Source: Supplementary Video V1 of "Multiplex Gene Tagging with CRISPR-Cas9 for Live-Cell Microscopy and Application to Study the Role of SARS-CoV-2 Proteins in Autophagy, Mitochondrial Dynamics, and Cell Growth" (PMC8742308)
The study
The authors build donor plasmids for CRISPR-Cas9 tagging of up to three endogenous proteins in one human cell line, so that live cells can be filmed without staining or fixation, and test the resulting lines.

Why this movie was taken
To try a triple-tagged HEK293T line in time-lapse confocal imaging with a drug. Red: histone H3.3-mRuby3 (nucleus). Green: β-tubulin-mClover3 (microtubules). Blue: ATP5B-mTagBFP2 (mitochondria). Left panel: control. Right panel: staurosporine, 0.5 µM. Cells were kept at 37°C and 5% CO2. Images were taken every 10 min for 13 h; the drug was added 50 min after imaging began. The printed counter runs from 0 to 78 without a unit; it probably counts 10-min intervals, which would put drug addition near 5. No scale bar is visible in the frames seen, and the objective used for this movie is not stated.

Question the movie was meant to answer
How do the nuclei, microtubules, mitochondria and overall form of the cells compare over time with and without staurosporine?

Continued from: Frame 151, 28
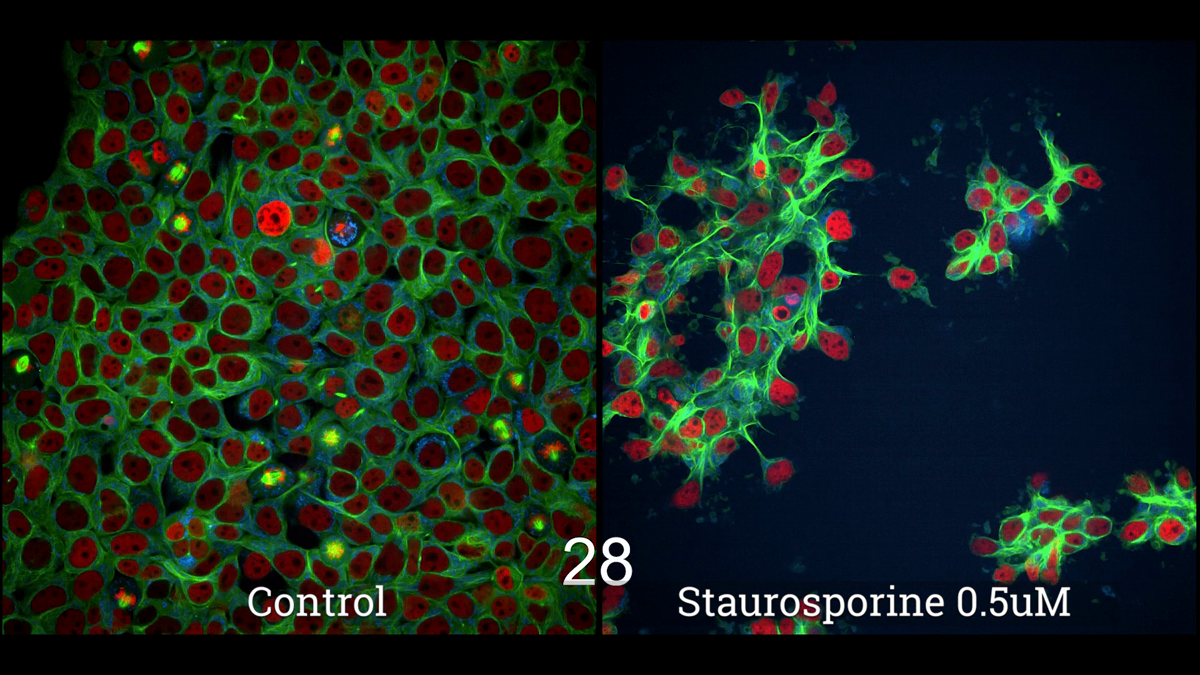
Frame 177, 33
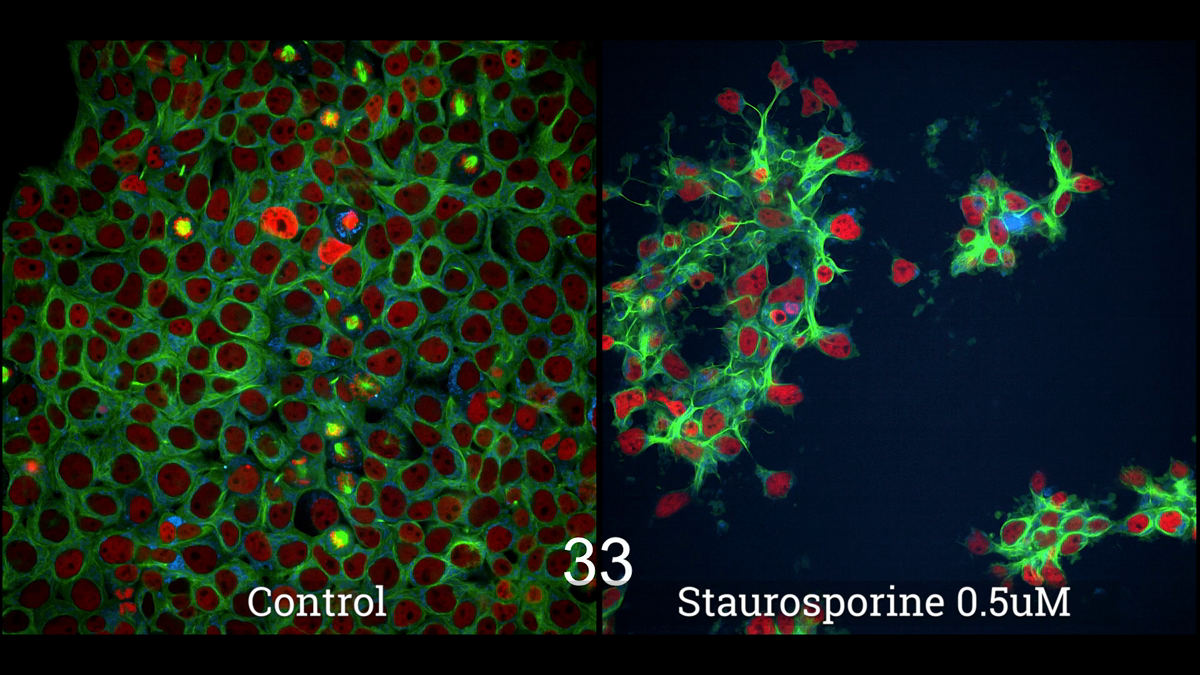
Staurosporine-treated cells keep losing their microtubule-filled extensions. The tubulin tuft beside the separated cell breaks into fragments by clock 30, and by 33 a compact cell lies beside them, as expected of cytoplasm left by retraction. Links to upper and lower border cells thin as well, and the large island's cables give way to finer, wavy strands, so retraction now seems to include some microtubule loss, although focus may contribute. The small island's ATP5B-bright patch, already there before the drug, enlarges to nearly twice its earlier area. Mitochondria may be clumping in a failing cell, but a control patch brightens similarly. Most treated nuclei in view stay whole, with no convincing spindle.

Control cells still cycle: one metaphase cell segregates its chromatin at 29 and leaves a midbody-like tubulin bar by 30, while a cell with mottled chromatin at 31 has a spindle at 32. Two spindles ringed by chromatin have now persisted since clock 0, over 5 h, either checkpoint-delayed or monopolar. The rounded, mitochondria-rich control cell's chromatin is compact and bright again, so its dimming at 28 was probably a focus effect.

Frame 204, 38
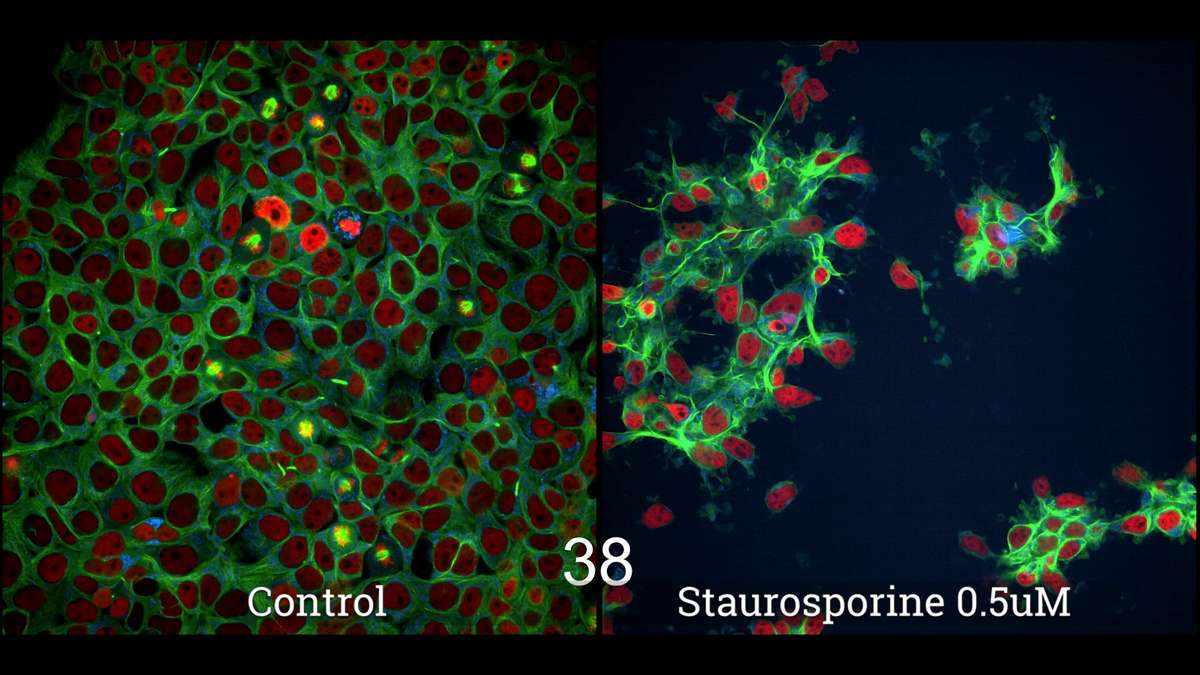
Staurosporine-treated cells are losing the last of their attachments while the nuclei still in view stay smooth. Two lower border cells of the large island, still trailing tufts at 33, are compact and isolated by 38, with little microtubule array left around smooth nuclei. Nuclei countable in the focal plane have fallen from about 90 at clock 19 to about 65, mainly in the large island, while the control count is steady; cells may have stacked out of focus, detached or died. In the upper small island, the arm keeps its tubulin, but H3.3 in its tip nuclei fades from about 35, a local example of the same uncertainty. ATP5B stays concentrated in that island, without clear spread to other cells. One rounded body in the large island brightens in H3.3 and tubulin together, more likely a shrinking cell than a new spindle.

Control cells show whole divisions: one has chromatin around a forming spindle at 33, metaphase by 34–35, anaphase at 36 and a midbody-like bar at 38. Another has a spindle by 35 and segregates only at 38. Two spindles still wait, so delay belongs to individual cells and the sheet remains healthy.

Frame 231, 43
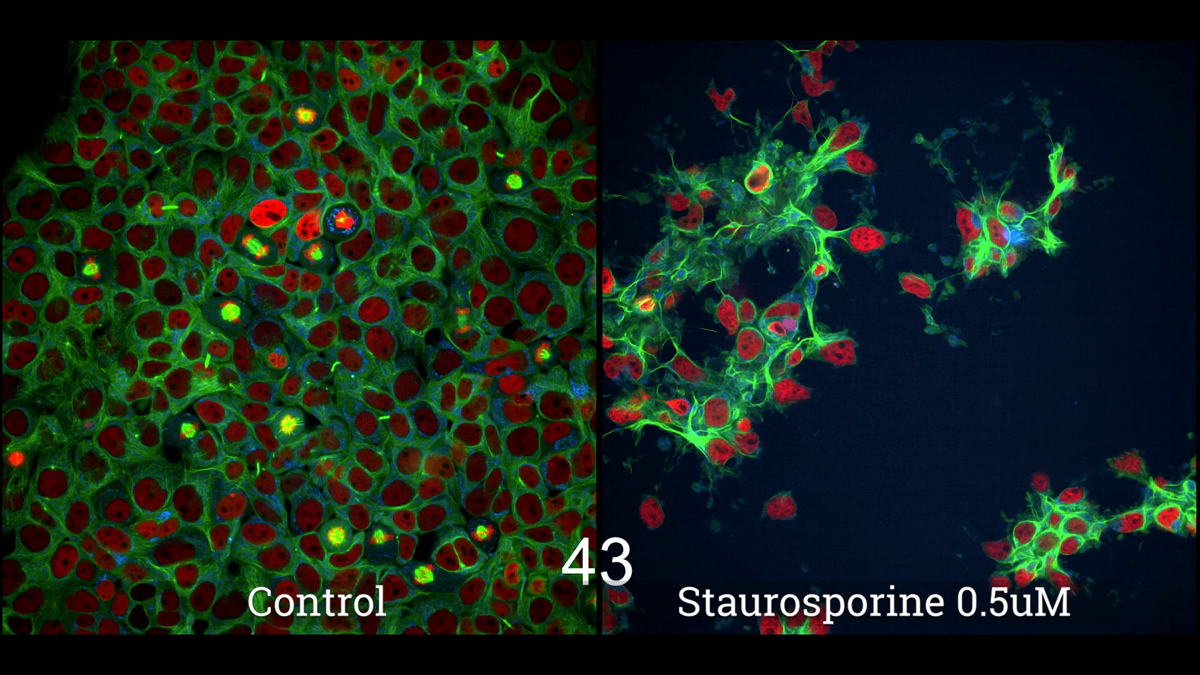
Control cells keep supplying the mitotic turnover that staurosporine-treated cells lack. One nucleus with mottled H3.3 chromatin at clock 38 gives way to a spindle by 39. A larger cell's nucleus is deeply indented at 40 and replaced by a spindle at 41, probably as centrosomal microtubules press in before envelope breakdown. Two metaphase cells segregate chromatin around 40, leaving midbody-like bars within one or two steps, and another spindle, held since 38, reaches anaphase by 43. Two star-shaped spindles below still wait. The rounded control cell again shows tubulin within its clumped chromatin, and fine microtubules now run out among its mitochondria, which favours prolonged mitotic arrest over death.

Treated cells, about 6 h into the drug, change slowly and form no convincing spindle. The lower small island draws an outlying cell inward, so some links still transmit pull. In the upper small island's arm a nucleus is faintly visible again, favouring focus over nuclear loss there. The large island's bright body becomes a bigger nucleus ringed by tubulin, its H3.3 collecting at the rim, so it is not simply shrinking; most nuclei in view remain whole.

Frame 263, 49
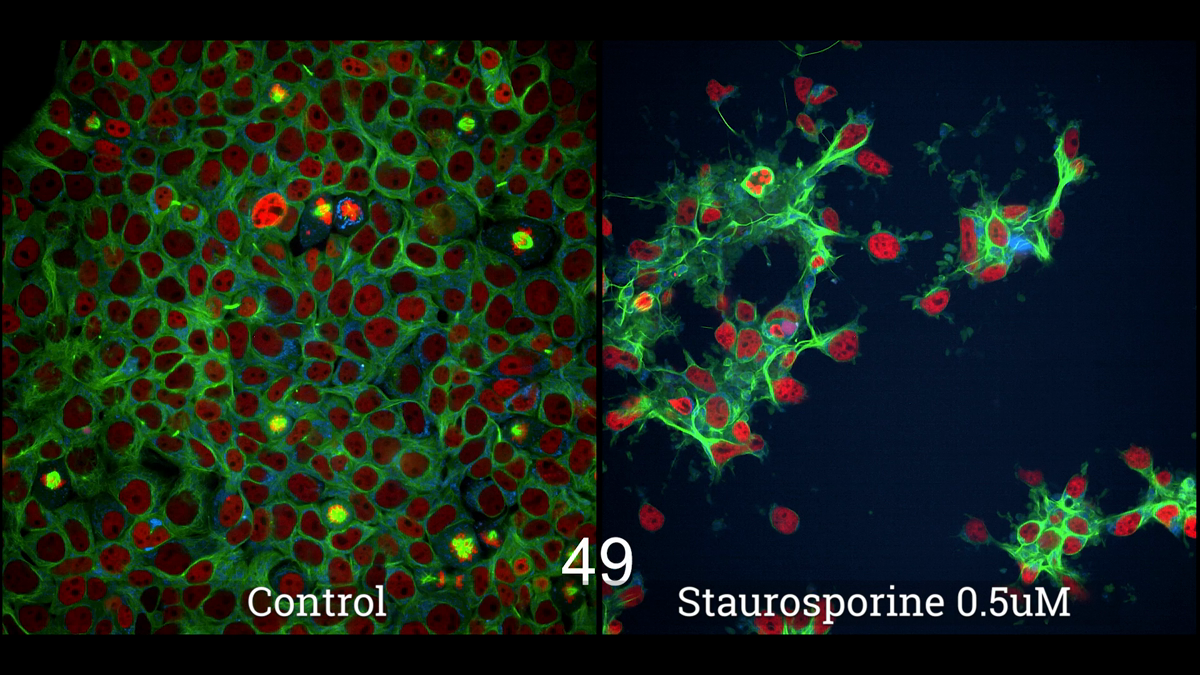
Control cells both enter and finish mitosis. The larger cell that built its spindle around clock 41 segregates its chromatin at 46 and has only a midbody-like tubulin bar by 48. The spindle already in anaphase at 43 leaves uneven chromatin masses at 44–45, so some chromosomes may have been mis-segregated. Beside it, an H3.3-bright nucleus becomes mottled at 46, breaks into scattered clumps at 47 as its envelope presumably fails, and forms a spindle by 48, with a chromatin fragment still outside. Near the lower margin, two nuclei parted only by a tubulin line condense together at 46 and share one unusually large spindle by 48, so that cell was probably binucleate and tetraploid. The star-shaped spindles and the rounded cell with tubulin inside its chromatin still wait.

Staurosporine-treated cells, about 7 h into the drug, lose contacts slowly. An edge cell of the large island stands further out, and a cell again lies apart from the lower small island, so the inward pull seen there is not lasting. In the tubulin-ringed nucleus H3.3 gathers into separate bright blocks by 47–49, which resembles apoptotic chromatin condensation in one cell. Most other nuclei in view remain whole, without a convincing new spindle.

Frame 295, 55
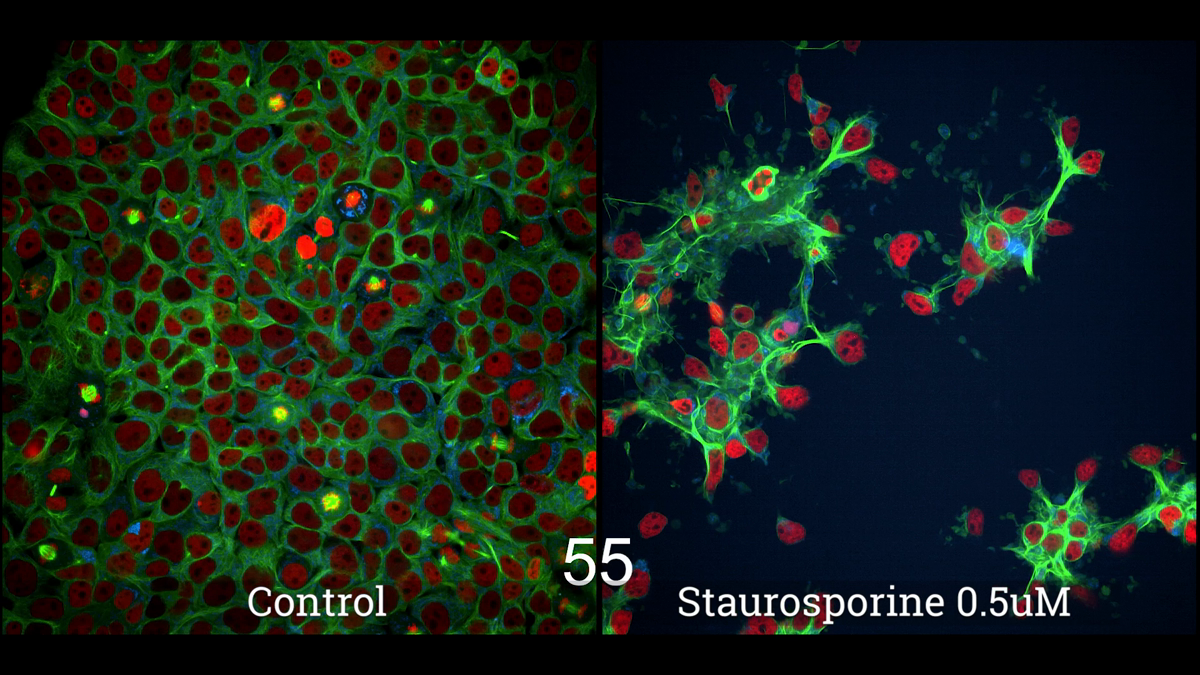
Control cells show that the length of mitosis is set cell by cell, whereas leaving it is quick. One metaphase cell segregates its chromatin at clock 52 and keeps only a midbody-like tubulin bar at 54. The cell that formed a spindle beside a stray chromatin fragment around 48 divides at 53 into two compact, H3.3-bright daughters; the fragment may be left out as a micronucleus. A mottled nucleus at 50 becomes a spindle at 51 and still waits at 55. The large spindle of the binucleate cell near the lower margin opens into a many-sided figure at 54, with chromatin at its corners, and about four chromatin masses lie apart at 55. Extra centrosomes probably gave it more than two poles; in other cultured cells, tetraploid cells often divide this way when centrosomes fail to cluster [PMC3208627]. The rounded cell ringed by mitochondria still encloses tubulin in its chromatin, so arrest remains likelier than death.

Staurosporine-treated cells, about 8 h into the drug, still retract without a convincing spindle. The lower small island tightens into a star with outer cells on thin arms, and the upper one's arm forks at its tip. The tubulin-ringed nucleus holds about five bright H3.3 blocks at its margin, and at 55 a bud appears on that cell, probably early apoptosis. Most other nuclei in view remain whole.

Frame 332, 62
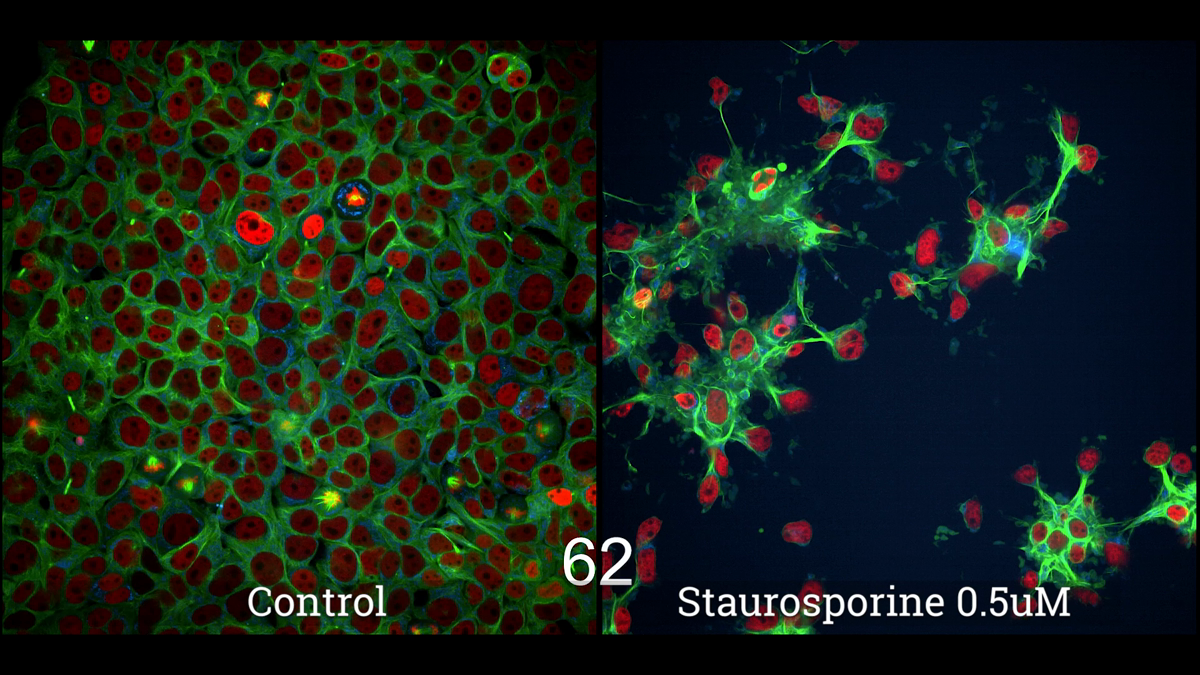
Control cells give another complete division to time, while one staurosporine-treated cell is probably dying. A control cell with clumped chromatin at clock 55 has a spindle at 56, holds it to 59, segregates its chromatin at 60 and keeps only a small tubulin bar by 62: about 40 min of waiting, then a quick exit. The multipolar division near the lower margin leaves a cross-shaped tubulin body at 56–57 among several re-forming nuclei, as if one midbody joined about four daughters. A cell beside a small H3.3- and ATP5B-positive body, probably debris, segregates at 58, and a midbody-like bar links its daughters by 60. Lower down, a gap opens at 56–58 as neighbouring cells form spindles, then closes by 62; mitotic rounding probably pulled the sheet apart before neighbours spread back. The star-shaped spindles still wait.

About 9.5 h into the drug, the tubulin-ringed cell of the large island extends two round, tubulin-filled buds at 56–60 and sheds them by 62. Its H3.3 is now four separate blocks at the nuclear margin. Blebbing and chromatin condensation together suggest apoptosis, although no caspase marker reports it. Most other nuclei in view remain whole. The island's cables fray further into short spikes, with no convincing spindle.

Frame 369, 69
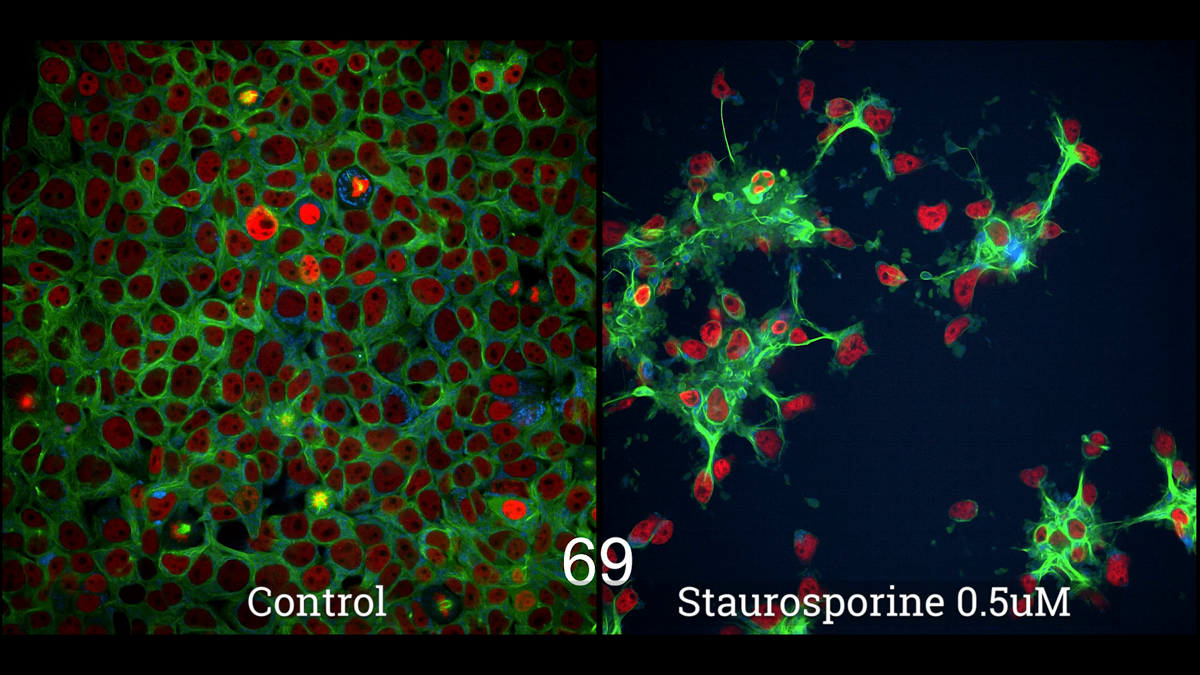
A control cell passes through most of mitosis quickly. Its large interphase nucleus of clock 62 has mottled chromatin at 63 and a bipolar spindle at 64, which holds through 67. By 69 it has two separated chromatin masses, so its attachment checkpoint was probably satisfied within 30–50 min. Two star-shaped spindles wait throughout. The rounded cell ringed by mitochondria repeatedly shows tubulin enclosed by clumped chromatin, so I still favour arrest over death. Below it, clumped H3.3 at 63 smooths into a nucleus with nucleoli by 69, perhaps decondensation after mitosis, though focus contributes.

Nearly 11 h into the drug, treated cells still lose contacts without a convincing spindle: a cell leaves the upper arched group, and an elongated one beside the small island becomes compact. The blebbing cell's shed buds lie beside it, and its four H3.3 blocks stay in place without scattering, so its probable apoptosis has stalled or is slow. A cell of the lower small island gathers tubulin into a cap by 67 and a bar by 69, more likely a collapsed bundle than a spindle, since its chromatin shows no clear metaphase plate.

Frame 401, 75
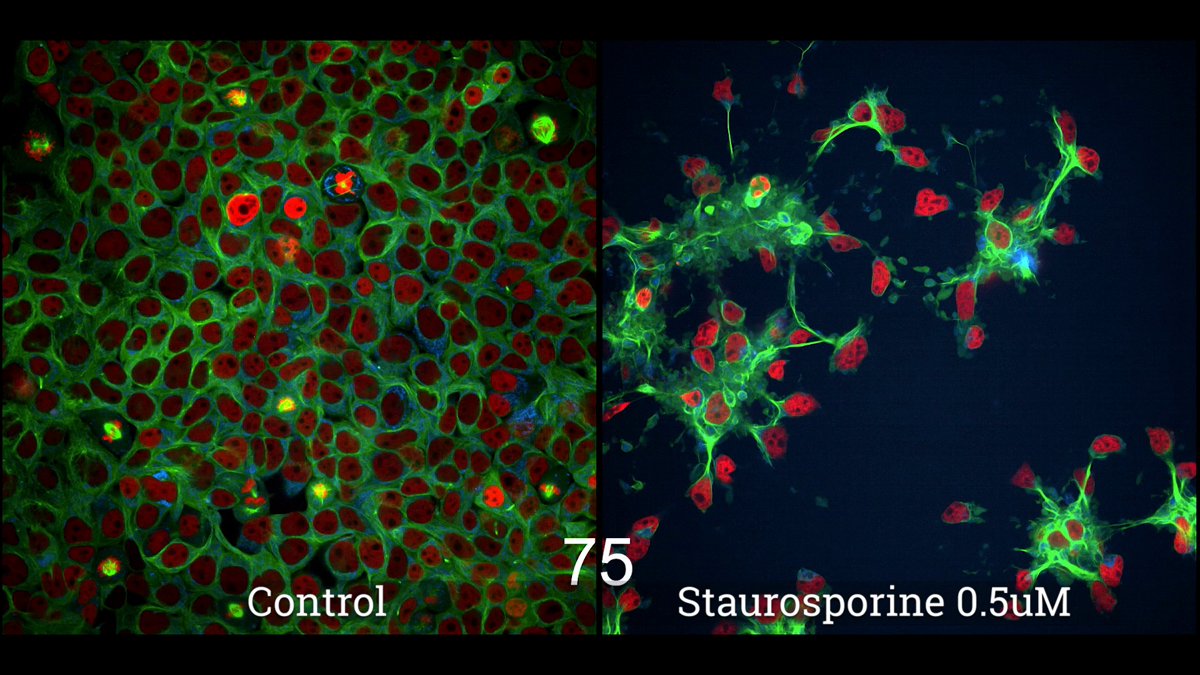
Control cells enter mitosis in several parts of the sheet at once. A cell beside the lower gap, its chromatin mottled at clock 69, has a spindle by 71 and two separated chromatin masses with tubulin between them at 75, so it satisfied its checkpoint within about an hour. A large interphase nucleus to its left gives way to a spindle between 72 and 74. Near the upper edge, two nuclei lying side by side with a tubulin line between them condense together at 73 and share one large, irregular spindle at 74, which is compact at 75. The cell was probably binucleate and tetraploid, clustering extra poles toward two. The star-shaped spindles still wait, and the rounded cell ringed by mitochondria keeps its clumped chromatin around tubulin.

Nearly 12 h into staurosporine, treated cells still form no convincing spindle. The cell of the lower small island loses its tubulin bar by 71 and keeps an ordinary nucleus, supporting a collapsed bundle. A long tubulin cable across the upper part of the large island stays continuous, so microtubules are bundled rather than generally lost. The blebbing cell's H3.3 stays in separate blocks, while most other nuclei in view remain whole: mitotic entry and cell form are lost with only isolated signs of nuclear apoptosis.

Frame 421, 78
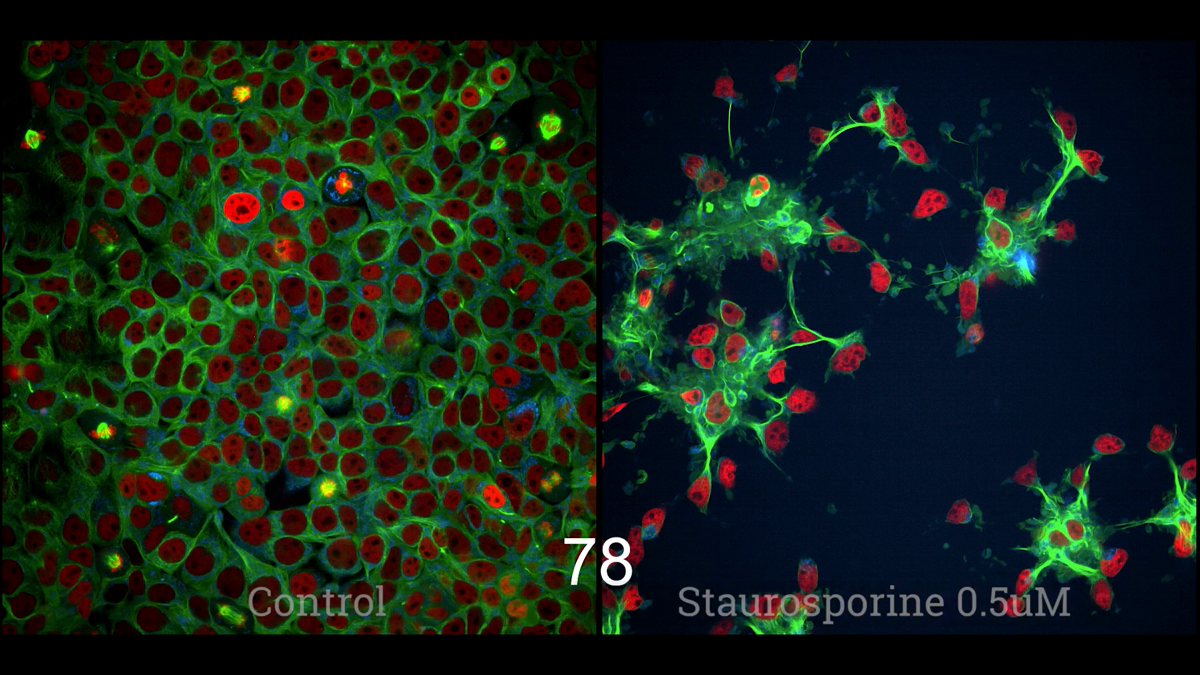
Control cells finish one division as another set is still waiting in mitosis. Beside the lower gap, the chromatin masses separated at clock 75 are already rounding by 76 and form two small, compact nuclei by 77, so envelope rebuilding follows segregation within about 20 min, probably as CDK1 activity falls. Near the right margin, another spindle apparently reaches anaphase by 77. A new spindle appears at 76 beside the large binucleate cell's spindle, which has not divided. Two star-shaped spindles and the mitochondria-ringed cell have been held since clock 0 and still show no exit, so their arrest lasts nearly 13 h.

About 12 h into staurosporine, treated cells change little: no convincing spindle forms, tubulin-rich arms persist, and the blebbing cell's H3.3 stays in separate blocks. One compact cell below the small island loses H3.3 signal from 77, through focus or possibly nuclear failure. About 50 nuclei can be counted in the treated plane, against about 90 before the drug, and the cells cover about 30% less area. Most nuclei still visible are whole, which fits sustained kinase inhibition disabling cell form and mitotic entry. Whether the missing ones left the plane, floated off or died cannot be told, and the fields' different starting densities limit the comparison.

